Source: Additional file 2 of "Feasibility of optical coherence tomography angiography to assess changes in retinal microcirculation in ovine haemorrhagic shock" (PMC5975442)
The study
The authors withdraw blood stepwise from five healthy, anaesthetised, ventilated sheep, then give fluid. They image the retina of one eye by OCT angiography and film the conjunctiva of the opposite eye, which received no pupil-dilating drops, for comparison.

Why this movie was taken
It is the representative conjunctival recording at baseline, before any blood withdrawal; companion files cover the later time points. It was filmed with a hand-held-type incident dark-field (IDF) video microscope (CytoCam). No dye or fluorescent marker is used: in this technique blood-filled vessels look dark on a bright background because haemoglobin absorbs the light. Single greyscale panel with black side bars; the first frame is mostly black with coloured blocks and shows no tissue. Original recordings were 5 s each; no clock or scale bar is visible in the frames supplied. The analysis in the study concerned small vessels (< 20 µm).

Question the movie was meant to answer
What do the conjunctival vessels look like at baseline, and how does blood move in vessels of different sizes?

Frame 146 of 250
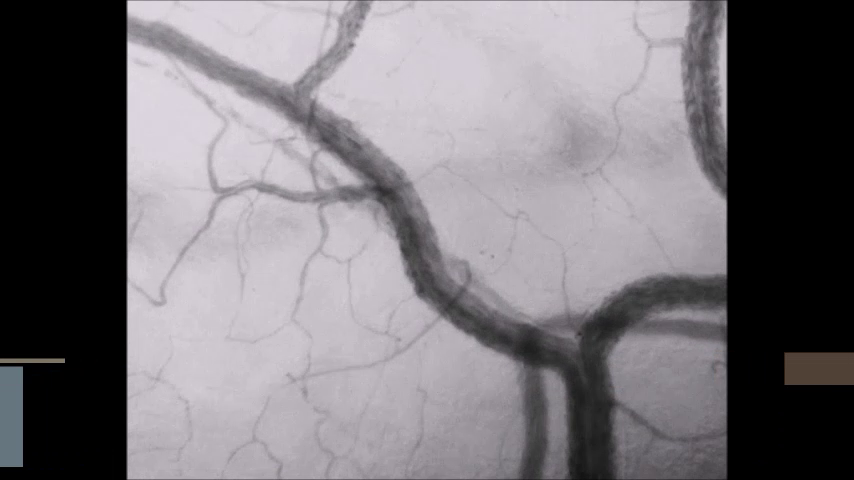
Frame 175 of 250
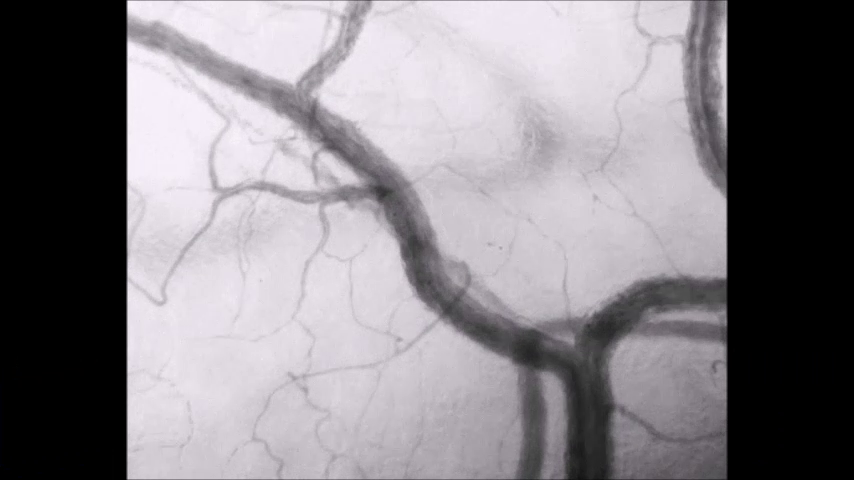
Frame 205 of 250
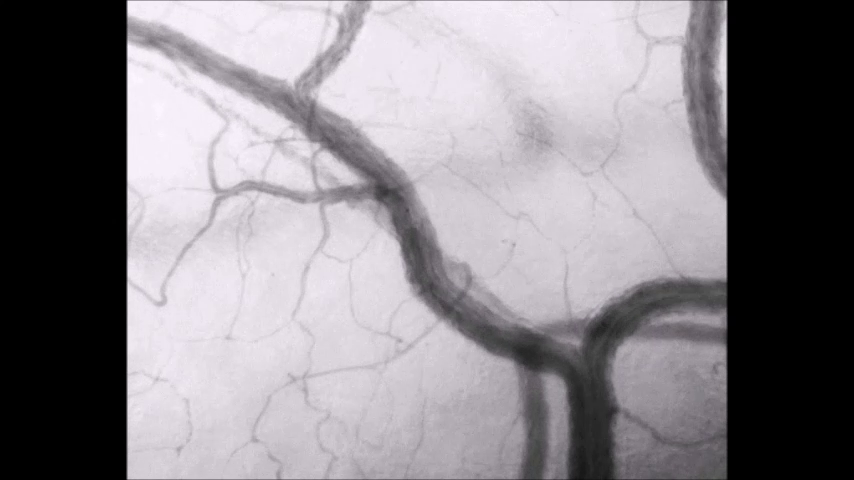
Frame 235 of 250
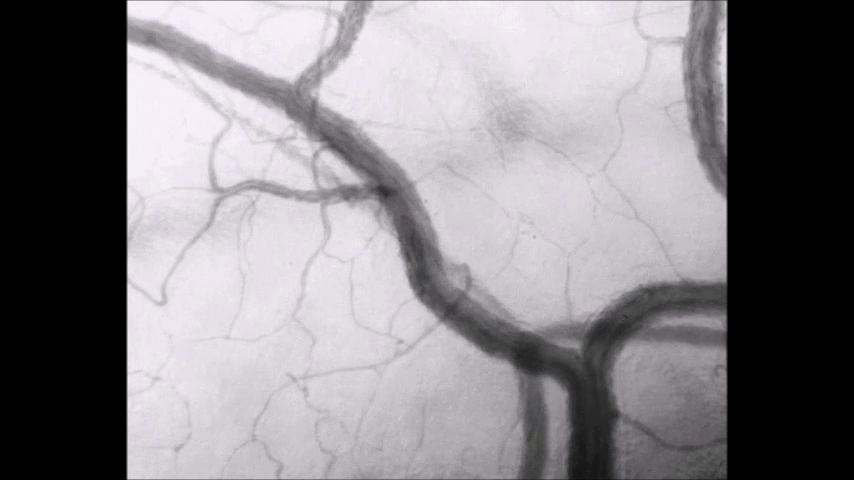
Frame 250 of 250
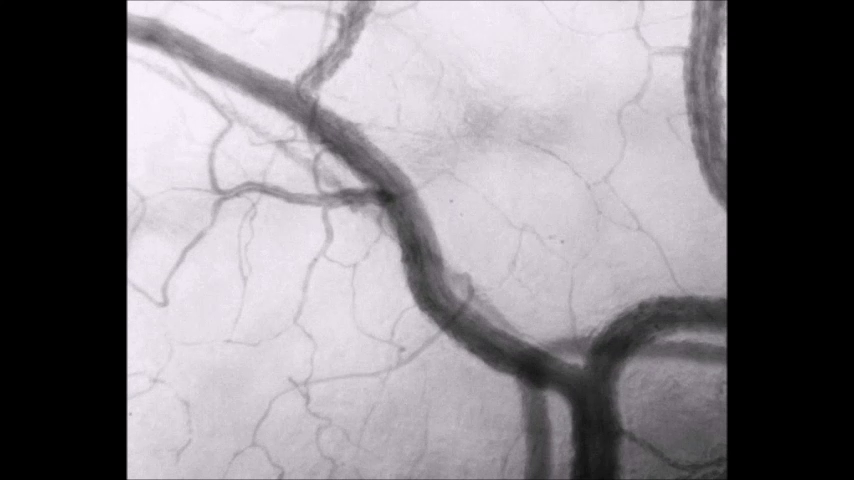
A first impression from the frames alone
Two wide vessels change red-cell texture together while the trunk does not; they may be one vessel looping out of view. The frames show the curved and edge vessels granular near 170, 177, 190, 210 and 230, and smoother near 164, 175, 184, 203, 223 and 235, with no obvious change in width. The trunk joins the same stem but does not follow the pattern. Both vessels leave the tissue on the same side. My inference is that they are two parts of one looping vessel, or share a drainage territory, so a flow pulse would reach both but not the trunk. Pulsatile flow is established in some small veins, but pulsation confined to one of two converging tributaries would be unusual. Focus or encoding could imitate it.

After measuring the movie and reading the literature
Two conjunctival vessels flicker in step, frame by frame
In one video of one sheep's eye, the blood in two wide vessels switches between grainy and streaky in the same frames, but the switching is too irregular to be mainly a pulse, and its cause (how each frame was recorded, or a shared change in flow) could not be tested.

What is untested comes first. Red-cell speed could not be measured, and frame timing, an electrocardiogram and the uncompressed file are unavailable. The cause therefore stays open; the label 'artefact' is a narrow judgement, not a demonstration.

What is seen: in this one movie of one sheep, blood in the vessel at the right edge and in the curved vessel entering the confluence alternates between grainy and streaky in the same frames. Over 107 unique frames their fine texture correlates at 0.79, against at most 0.24 when one trace is shifted in time; 9 of 9 pairs of vessel thirds agree. All 6 frames the first reader called smooth are below average in both vessels, and 4 of 5 called granular are above. Regressing out background pixel noise leaves 0.75. A less directional texture measure gives only 0.46, no better than edge against mid trunk (0.43), so the selectivity depends on the measure.

It is not focus: walls and capillaries do not follow. Long streaks persist while grain changes, and in the edge vessel smooth frames are lengthened along but not across the axis, as motion smear would do.

The contrast with the trunk is mostly right: 14 of 18 trunk windows barely follow, but 4 follow at 0.26-0.41, and both stem windows at 0.34-0.47.

The proposed pulse fits less well. Switching occurs between neighbouring frames with almost no memory. The slow share of variance is 0.22 against 0.18 for white noise, and a component near 103 per minute carries 15% (p=0.047), where the paper's median baseline heart rate is 86. Zero lag argues against grainy blood carried through a loop. Whether the vessels connect off screen is unknown.

I lean to a recording effect on smear (about 45%), with a genuine shared speed fluctuation close behind (about 37%). Against my reading: most of the trunk is quiet, only 1 of 3 trunk segments shows the wall-layer response it predicts, brightness is steady to 0.7%, and the device uses a 2 ms pulse.

In the other movies, 0 of 2 show coupling as strong, though moderate coupling (0.48-0.53 after correction) exists. The parts of the paper read and all its figures do not report the effect. Selective pulsation in anastomosed vortex veins and pulsatile episcleral veins are known; only this irregular two-vessel flicker was not found described.

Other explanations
(1) Shared real speed fluctuation in the two vessels (common drainage or supply; heart, ventilator or probe pressure), about 37%. For: selectivity, zero lag, lengthwise smear, a weak 1.72 Hz component (103/min; paper's baseline heart rate median 86, IQR 85-94). Against: 85% of variance is not at that frequency, slow share is close to white noise, p=0.047 only; a normal pulse should be smooth over the roughly 15 frames of a beat; the stem's left side follows at least as well as its right. Measured camera motion does not explain it (|r| up to 0.24).
(2) Video compression, about 10%. For: background pixel noise correlates 0.12-0.25; smooth frames resemble their neighbours slightly more (edge 0.065 vs 0.033); the isotropic measure of the curved vessel correlates over a third of the field. Against: partial r stays 0.75; the trunk, with similar texture amplitude, mostly does not follow; no convincing repeat with frame number (77 tests, lowest p 0.00 in a plain strip, 0.01 in the curved vessel at modulo 10). Frame types could not be read.
(3) The same blood content carried through one loop, about 5%. Against: no consistent transit lag, even in single-frame switches. A loop sharing a speed change falls under (1).
(4) Focus, about 3%. Against: walls and capillaries do not follow.

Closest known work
Nearest to the proposed biology, PMC8298457 (opened, passages): pulsatile flow in 76 of 295 eyes, in 75 of them in vortex veins joined by anastomosis. Same: pulsation selective for connected veins. Differs: choroidal, human, ICG angiography, cyclic. PMC10607137 (opened, passages): pulsatile flow from aqueous into episcleral veins with the ocular pulse; differs: aqueous-driven and cyclic. Nearest to the preferred reading, PMC4722634 (opened, passages): the short pulse is used to avoid blur from fast-moving erythrocytes; and PMC4512989 (opened, passages): CytoCam, 2 ms synchronised pulse. Neither passage set describes frame-to-frame flicker. PMC6451216, PMC5384077, PMC8124391: titles/abstracts only, conjunctival blood velocity. What is left as new is only the description: irregular frame-by-frame texture synchrony of two vessels in one movie; 8 searches found no report of it.

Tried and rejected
Frame-to-frame displacement to obtain speed and direction: no reliable peak in any wide vessel; kymographs unreadable for flow, so venous or arterial identity and flow direction are unknown. Automatic search for distant synchronous blocks in all movies: dominated by frame border and static vessel edges, not used. Isotropic texture measure: weaker and less selective (0.46); along/across ratio weaker (0.48); both kept as contrary evidence. Vessel width as a pulse marker: too noisy, especially for the edge vessel cut by the frame. No ECG, ventilator trace, frame-type record or uncompressed recording available.

